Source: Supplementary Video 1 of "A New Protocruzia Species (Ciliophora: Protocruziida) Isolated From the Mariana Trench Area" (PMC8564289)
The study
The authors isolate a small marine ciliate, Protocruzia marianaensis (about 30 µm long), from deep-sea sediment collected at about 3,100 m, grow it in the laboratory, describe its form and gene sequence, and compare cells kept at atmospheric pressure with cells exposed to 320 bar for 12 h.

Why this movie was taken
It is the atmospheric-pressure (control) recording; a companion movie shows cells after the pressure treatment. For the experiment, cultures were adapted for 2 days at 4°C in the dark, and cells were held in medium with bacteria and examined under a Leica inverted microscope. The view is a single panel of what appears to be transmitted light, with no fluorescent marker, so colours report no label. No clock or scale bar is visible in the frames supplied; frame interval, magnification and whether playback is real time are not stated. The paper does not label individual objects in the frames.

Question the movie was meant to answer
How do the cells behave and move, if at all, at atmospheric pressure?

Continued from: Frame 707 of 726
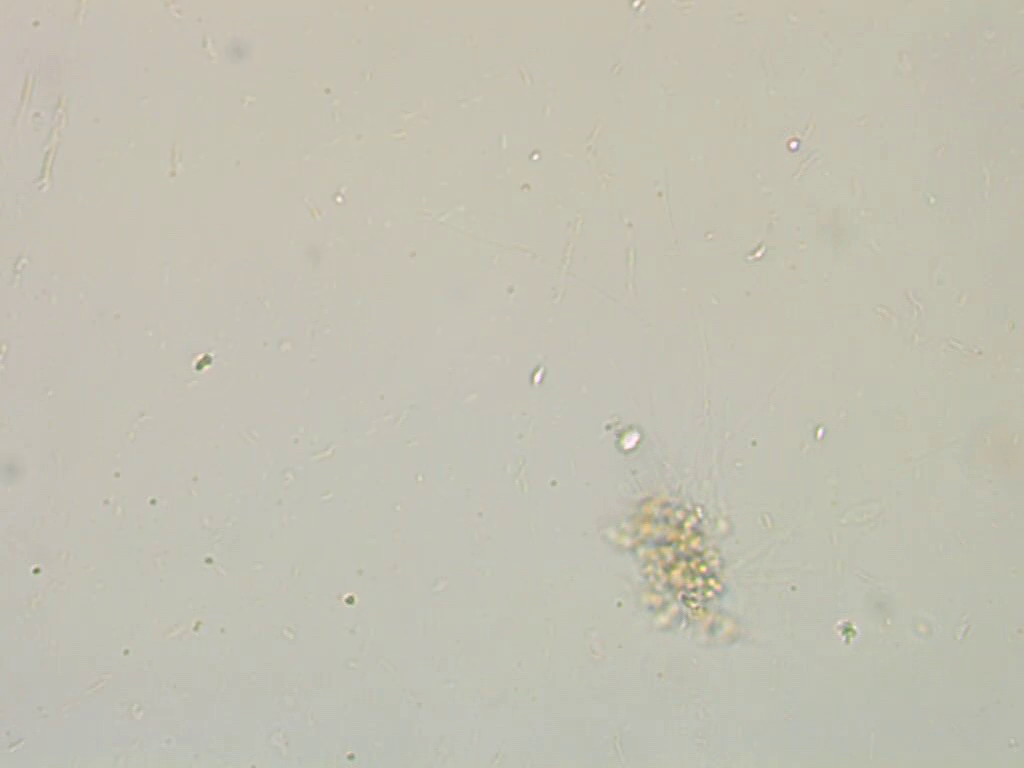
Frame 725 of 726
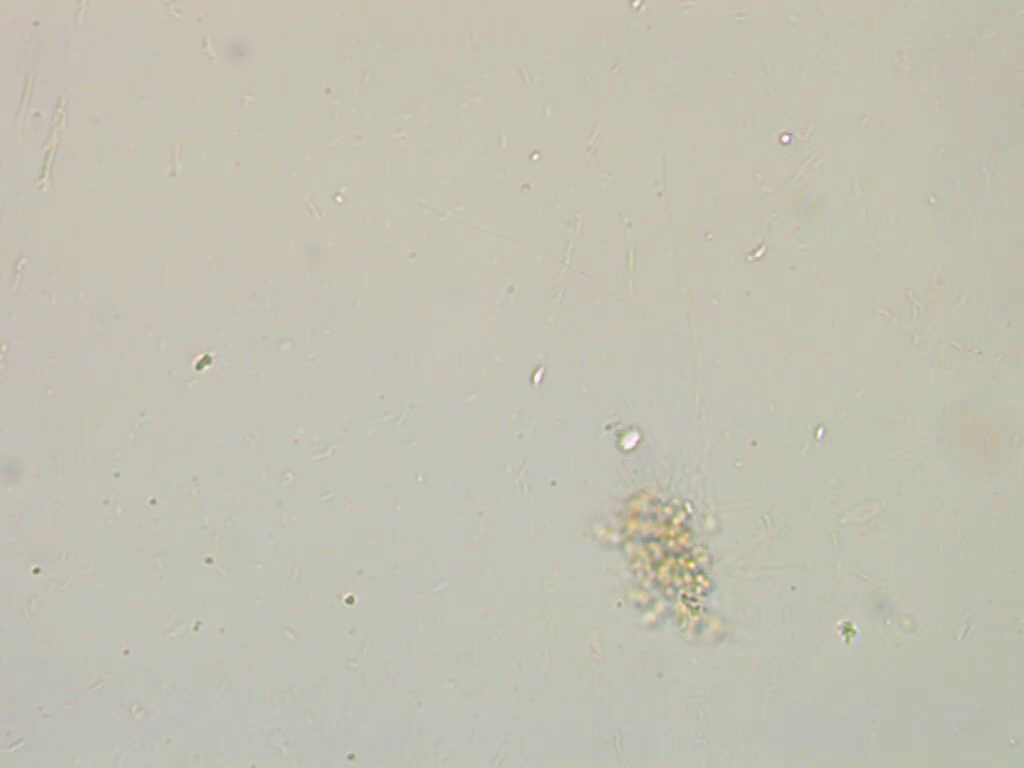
No *Protocruzia* cell is recognisable as the recording ends, so this last stretch shows only an area that sparse, roaming cells have left. The granular clump creeps about a fifth of a body length and keeps its shape and its filaments, while the sphere moves about as far in a broadly similar direction. Two faint, strongly defocused bodies drift farther, as weak flow would do if they lie higher above the surface. Some blurred spots do not move at all and are probably dirt in the optics, so blur alone does not reveal height.

Taken together, the control cells stay intact and swim forward pointed end first. They run at a fairly steady pace in gentle arcs that bend either way, and now and then slow sharply or almost halt and swing clockwise, away from the flank with the ciliary fringe. Sustained ciliary beating, with brief local changes in beat that steer the cell, probably explains both. No sustained backing up or lasting stop was seen, and feeding was never shown. Any effect of pressure requires the companion movie.

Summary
*Protocruzia marianaensis* is a bacteria-eating ciliate. As in other ciliates, its thrust probably comes from dynein-driven cilia. Individual body cilia are not resolved here, but a fringe behind the pointed front, probably oral cilia, shows in the sharper frames. The frames show no clock, so times are frame numbers.

Three intact cells swam forward on diverging headings while nearby particles stayed put (frames 1–21), and had left through the edges by about frame 31. After an empty stretch, single cells or pairs crossed the area between about frames 175 and 401. One near-stopped and pivoted at 219–229, 285–299 and 369–375; another crossed straight over or under the granular clump and left (391–401).

A cell entering at about frame 435 made a U-turn, reached the clump by 491 and left by about 503. Cells clipped the edges at 541–551. Another entered at about 595, passed the bright body and clump by 649, and left by 669. No ciliate was recognisable from then to frame 725.

The clump crept throughout from frame 113, roughly in step with a small sphere, probably carried by weak flow. Its motion was far slower than the cells' and did not depend on a visible ciliate.

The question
At atmospheric pressure the cells swim actively, alone and forward, with the pointed end leading. Typical cruising is about a third of a body length per frame. Runs bend gently in either direction; slow, sharp turns, including near-halts with pivots, go clockwise. No sustained backing up, lasting stop or bursting was seen.

The movie answers the question clearly for whether and broadly how they move: frames 1–29, 175–401, 435–503 and 595–669 show it. It answers only partly for speed, because timing is missing, and for behaviour more widely, because ciliary beat, feeding and swimming height are not resolved. It cannot show a pressure effect without the companion movie.

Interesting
First, sharp turns have a handedness. Of 22 overlapping short stretches at well below cruising speed, 19 turned clockwise by more than 15° and none counterclockwise, while gentle arcs at cruising speed went both ways. The fringe stayed on the cell's left as viewed, so sharp turns swing away from it. *Paramecium* is reported to turn away from its oral side too, and weak stimuli can turn it without backing [PMC8208649]. A partial, brief change in ciliary beat could explain this. I am fairly sure of the pattern in these few cells, not of the cause. High-speed imaging of cilia with calcium imaging would test it.

Second, the fringe keeping to one side means cells do not roll, so they probably glide along a surface. Other ciliates slide on walls, with cilia that touch the wall nearly ceasing to beat [PMC6284593]. Confidence is moderate, since height was not measured; side-view imaging would settle it.

Third, cells passed particles, the bright body and the clump, even going straight across the clump, without visible avoidance or prolonged feeding (frames 5–21, 391–401, 491–503, 643–669). Weak contact, low mechanical sensitivity or adequate feeding could explain this. Controlled frontal touches and fluorescent bacteria would test it.

Fourth, the clump carries fine, straight radiating filaments that travel with it (frames 443, 595, 725). They could be filamentous bacteria or another protist's pseudopodia. I am confident they exist, but unsure what they are. DNA and tubulin staining, plus sequencing of the picked clump, would identify them.

